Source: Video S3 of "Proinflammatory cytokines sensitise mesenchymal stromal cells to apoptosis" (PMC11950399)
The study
The authors grow human mesenchymal stromal cells (MSCs) in culture, expose them to different cell death stimuli, including BH3 mimetic drugs that inhibit the pro-survival proteins BCL-2, BCL-XL and MCL-1, and ask how the cells respond. Other experiments use inflammatory cytokines or inject MSCs into mice.

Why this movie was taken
It shows untreated human bone marrow MSCs, with no BH3 mimetic drugs, and is paired with a movie of drug-treated cells (Video S4). Single panel: the grey image is a transmitted-light view of the cells; green is Annexin V, which labels phosphatidylserine exposed on the cell surface, used here as a marker of apoptosis. The methods describe live imaging on a spinning disk confocal microscope with a 63x objective at 37 °C. The printed clock runs from 0 to 91 min over 14 frames, so about 7 min apart. A white scale bar is drawn, but its length is not given in the material available.

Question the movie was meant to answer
What do the shape and Annexin V staining of MSCs look like over time without drug treatment?

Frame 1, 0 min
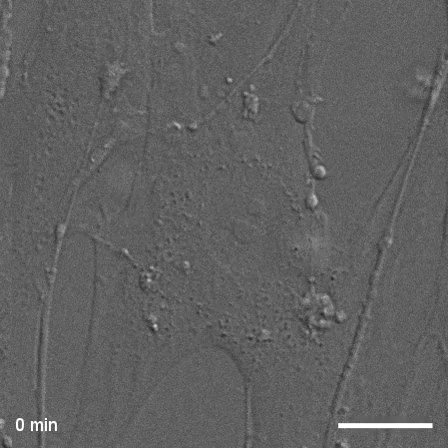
Bone marrow MSCs are adherent, fibroblast-like cells that spread thinly over the dish, held out by actin stress fibres pulling on adhesions to the substrate. A living MSC uses ATP-driven flippases to keep phosphatidylserine on the inner leaflet of its plasma membrane, and BCL-2, BCL-XL and MCL-1 keep BAX and BAK from permeabilising its mitochondria. In apoptosis generally, that permeabilisation activates caspases, which disable flippases and switch on the scramblase XKR8, so phosphatidylserine reaches the surface and Annexin V can bind. No drug blocks the pro-survival proteins here, so the movie tests whether the cells hold this state unaided, and through imaging itself.

At the start they look alive. One very flat cell fills the centre, its organelles and vesicles scattered as fine granules around a smoother region that is probably the nucleus. Its lower margin forms a smooth concave arc running into a thin process, the shape expected of a contractile edge pulled between adhesions. Neighbours extend long, slender processes alongside it. No Annexin V signal is visible, and no cell body is rounded or blebbing. Beads on one thin strand and several vesicle clumps could be retraction remnants, shed vesicles or old debris; without Annexin V on them, they are not evidence of apoptosis.

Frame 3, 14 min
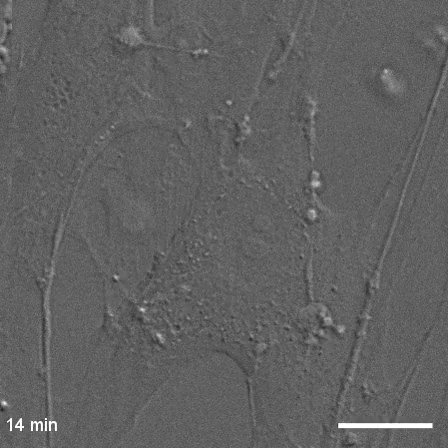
The central MSC is probably withdrawing its margin on one side while staying anchored elsewhere, the local remodelling expected of a living, migratory cell. Most of the change comes after 7 min: a diagonal edge becomes distinct beside the nucleus, granules gather just inside it, and a smoother area opens toward the neighbour with the long process. Faint lines crossing that area could be retraction fibres or the thin lamella of another cell. Myosin II pulling on actin while adhesions on that side release would explain the shift. The lower concave arc and its process hardly move, so tension there seems to hold.

Above the cell, a slender process loses its earlier continuous course and now ends in a blunt tip farther back, consistent with detachment and recoil.

Apoptotic contraction could also pull in edges, but it usually rounds up the whole cell with blebbing. This cell stays flat, its nuclear region with faint nucleolus-like bodies persists, and no Annexin V signal appears, so there is no sign of detectable phosphatidylserine exposure.

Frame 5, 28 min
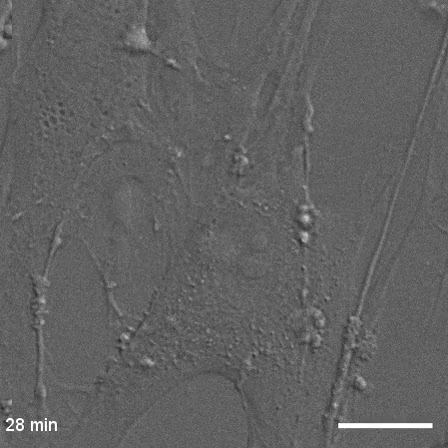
The central MSC begins to shift bodily while thin processes around it are remodelled. Between 14 and 28 min its lower concave margin advances by about a quarter of a scale bar into the cell-free gap, and its nuclear region and the strand crossing it move the same way. The left neighbour's lower process barely moves, so field drift alone does not explain this; actomyosin pulling the body toward adhesions on that side probably does.

Near the top, a thread shortens steadily toward its small anchoring body, as a retracting tether would. On the strand, two beads draw closer, mostly after 21 min, and by 28 min the segment below them has thinned into a fine beaded line. Membrane tubes can pearl this way when tension rises abruptly (PMC9950420), so this is probably a retraction fibre or a withdrawing process. The left neighbour's process gains a knobbly swelling by 21 min, and its upper arch fades until it ends in a blunt tip, probably by retraction.

The smooth area beside the central cell keeps a faint texture, so a very thin lamella may still cover it. A hazy oval there has sat out of focus in about the same place since the start, so it is weak evidence of a second nucleus.

Beading alone could suggest fragmentation, but no cell body rounds up and no Annexin V signal appears.

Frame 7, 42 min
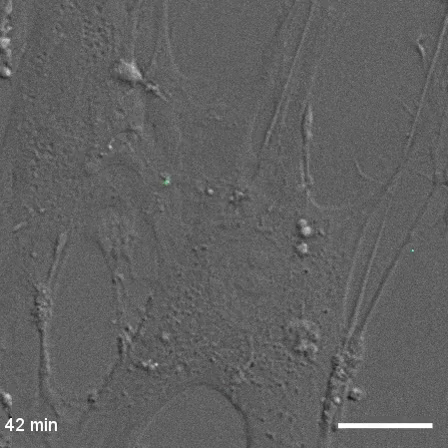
The central MSC keeps advancing its lower concave margin into the cell-free gap, and the thin process at that corner broadens into the cell border, as a spreading lamella would do. Annexin V now appears, but only on a fragment. A small particle above the central cell, unlabelled at 28 min, carries a faint punctum by 35 min that is brighter at 42 min. A membrane remnant cut off from its ATP supply would lose flippase activity, or could leak and let Annexin V reach inner-leaflet phosphatidylserine; a sticking dye aggregate is also possible. A second speck, seen only at 42 min, is too brief to interpret. No cell membrane lights up, so this is not evidence of MSC apoptosis.

The beaded thread over the central cell fades nearly to background by 42 min, with unlabelled beads still above it, so it has thinned or left the focal plane. The strand above the beads now joins a concave membrane edge reaching the right-hand neighbour, as tense edges between adhesions do. That neighbour's process splays into several taut strands by 35 min, probably as membrane between adhesions withdraws. Above the central cell, a smoother gap suggests another thin lamella receding.

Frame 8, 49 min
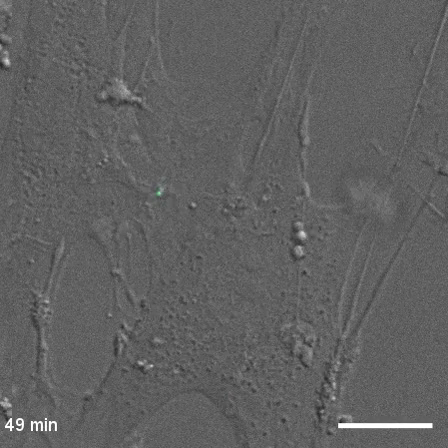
The MSCs keep rearranging thin attachments without any sign that a cell is dying. The small body near the top travels toward the Annexin V-positive particle, about twice as far as that particle itself shifts, while its trailing tip shortens and its outline turns knobbly. Release of one adhesion and contraction toward another would do this; small blebs are possible, but it carries no Annexin V. On the central cell's left side, thin curved edges and strands now border smoother gaps, probably where membrane withdraws between adhesions. The lower concave margin creeps forward again.

Annexin V stays confined to the same particle, now near the end of a faint membrane edge, which fits a shed or torn remnant. The second speck is gone, so it was probably noise or a drifting aggregate.

A faint straight thread is visible again between the beads and the vesicle clump below, so it probably stayed connected and had only thinned or left focus. The hazy patch beside the right-hand neighbour is out of focus and unlabelled, more likely floating material than a bleb.

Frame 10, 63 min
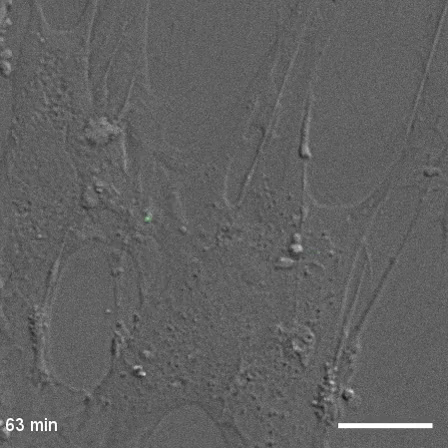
The central MSC region is shifting as a sheet: upper material is drawn inward while the lower concave margin advances a little farther into the cell-free gap. The small body, the Annexin V-positive particle and an unlabelled particle beside it move toward the cell's interior two to three times as far as the lower margin does. The tip of the process entering from above shifts the same way, leaving smoother ground behind. Actomyosin pulling back a thin lamella would carry surface-bound remnants with it, so the small body may be partly a passenger. It flattens into a granular patch, and below it scattered puncta give way to a separate small fold, perhaps gathered membrane.

On the strand, the lowest bead slips sideways by 56 min and is drawn out beside the others by 63 min, as a vesicle released from a tense tether could.

Beside the left neighbour, membrane forms a more continuous concave border around an oval, probably cell-free gap. The hazy patch is gone by 56 min, revealing an intact arc, which supports floating material.

Annexin V brightens on its particle at 56 min, then dims by 63 min without spreading. A faint speck appears on the central cell beside the beads, too weak to interpret. No cell body rounds up or labels, so apoptosis remains unsupported.

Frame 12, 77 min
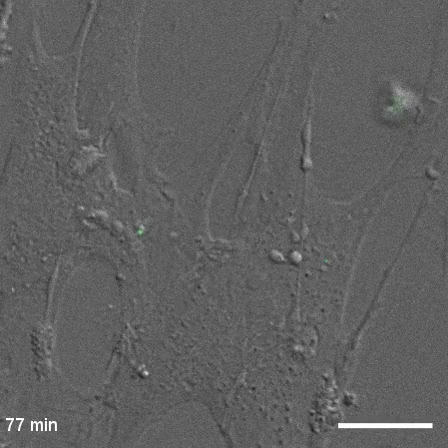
The central cell stays flat, with its nuclear region in place, and its lower concave margin, which had been advancing, now stands still while other margins keep changing. The strip of membrane closing the lower end of the oval gap holds at 70 min but is no longer distinct by 77 min, while knobbly membrane persists on both flanks. An adhesion probably gave way, although a very thin lamella could escape detection. Beside the right-hand neighbour, one of the splayed strands is gone by 70 min, probably retracted. Above the central cell, paired process edges separate and one now ends in small folds, perhaps ruffling or membrane gathered by retraction. A swelling on the slender strand moves with the beads, their spacing nearly unchanged, so the strand is probably carried along rather than transporting the swelling.

Annexin V stays on the original particle. The small body from above has become a flat granular patch, and the separate fold below it lengthens toward the particle without labelling. A hazy, Annexin V-positive mass appears only at 77 min. Its sudden arrival out of focus fits floating dead-cell debris or aggregate better than an attached MSC starting apoptosis. The speck beside the beads, faint at 56 min, is visible again but remains tiny.

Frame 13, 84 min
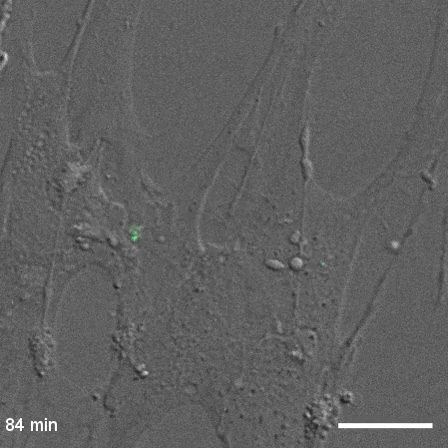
The MSCs keep their bodies spread and go on adjusting thin margins, while Annexin V expands only on the remnant beside the elongated fold. There the compact punctum gains a broader, hazier lobe, with labelled area and total signal both about threefold higher than at 77 min, and a curved membrane edge is now clear just next to it. More inner-leaflet phosphatidylserine may have become accessible as the remnant swelled or leaked, or another labelled fragment may have stuck to it. The signal does not spread along the edge or into the fold, so loss of lipid asymmetry still looks local.

Above the central cell, the process's folded end flattens into a smoother curved border, which favours transient ruffling or gathered membrane being pulled taut. The oval gap stays open.

The hazy Annexin V-positive mass is gone, supporting floating debris. The speck on the central cell persists beside the beads without growing much, so it is probably an attached particle. A new unlabelled bead beside the right-hand neighbour's process could be settled debris.

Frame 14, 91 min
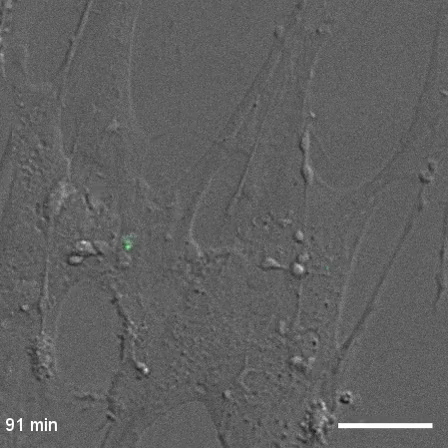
The MSCs end the movie still spread and still adjusting tension at their margins. The elongated fold beside the Annexin V-positive remnant condenses into two compact, smooth lobes, and the curved membrane edge running to that remnant is no longer distinct, as if a thin attachment had let go. The small body from above stays separate, a granular patch at the end of a process. Lobes, remnant, granular patch and the left neighbour's rough membrane shift the same way while the central cell's lower part hardly moves, which suggests that a contracting upper sheet carries them. The lobes could pass for blebs, but they carry no Annexin V.

On the remnant, Annexin V holds without spreading, and the speck on the central cell fades. The bead that lies beside the strand tapers into a tether to its neighbour, and short strands now reach into the oval gap's lower end, perhaps new protrusions or retraction fibres. The bead beside the right-hand process is gone, so it was probably floating rather than settled.

Across 91 min, no cell body rounds up or labels. In this field, untreated MSCs apparently keep phosphatidylserine inside, although one short movie cannot exclude later or rare death.

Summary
A living MSC stays spread by actomyosin tension against adhesions. Its flippases keep phosphatidylserine on the inner leaflet, while BCL-2, BCL-XL and MCL-1 restrain BAX and BAK. With no drug blocking these proteins, the cells stayed flat for 91 min, although they moved and their thin margins changed constantly.

Between 0 and 28 min, slender processes retracted, the left neighbour lost its upper arch, and beads on a strand over the central cell drew together. From 14 to 63 min the central cell's lower concave margin advanced by rather more than half a scale bar into a cell-free gap, then stopped, while material above was drawn inward. From 28 min, membrane beside the left neighbour stayed almost still, so this is cell movement rather than field drift alone. By 49 min, the right-hand neighbour's process had splayed into taut strands, and by 63 min a continuous membrane edge framed an oval gap beside the left neighbour. Adhesion release and contraction probably drive these changes.

Annexin V first marked one small particle at 35 min and stayed there, expanding about threefold at 84 min. A labelled, out-of-focus mass seen only at 77 min was probably floating debris, and a faint speck on the central cell, first seen at 56 min, remained tiny.

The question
Untreated MSCs remain flat and elongated, with long, shifting processes, and their cell bodies show no detectable Annexin V. The movie answers this clearly for this field and these 91 min, but only partly for untreated MSCs in general, because few cells are in view and most extend beyond it. There is no visible Annexin V from 0 to 28 min. Later it marks only a particle, debris and specks, under 0.2% of the field, and no visible cell body rounds up or blebs extensively. In the paired drug-treated movie (Video S4), cells retract, round up and bleb between about 16 and 40 min. Annexin V covers parts of cell bodies from 40 min and about 8% of the field by 104 min. Rounding and blebbing there precede broad labelling, so the persistently flat shape here is independent evidence that these cells are not in overt apoptosis. Weak labelling below the display cut-off, and early mitochondrial commitment, are not excluded.

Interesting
1. Knobbly, granular patches persist on the left and right neighbours' processes, and the right one travels along its process between 28 and 91 min, farther than the central cell's arc shifts. They could be ruffling actin zones or membrane gathered by retraction. The movement is clear, the cause uncertain. LifeAct and a membrane dye, with and without Arp2/3 or myosin II inhibition, would separate these.

2. Beads on the strand over the central cell draw together, one slips off sideways by 63 min, and at 91 min it is joined to its neighbour by a tether. They could be migrasomes, which human bone marrow MSCs form on retraction fibres (PMC9926842), or simply pearled membrane. I have low confidence in migrasomes. Tetraspanin-4 imaging and electron microscopy would test it.

3. Annexin V stays on one particle for nearly an hour without spreading to the adjacent membrane, even when a nearby unlabelled fold condenses into two lobes. It may be a shed or torn remnant that lost lipid asymmetry locally. Confinement is clear, origin is not. A membrane-impermeant dye, a caspase reporter and prelabelled cell membranes would distinguish leakage, apoptotic debris and dye aggregate.

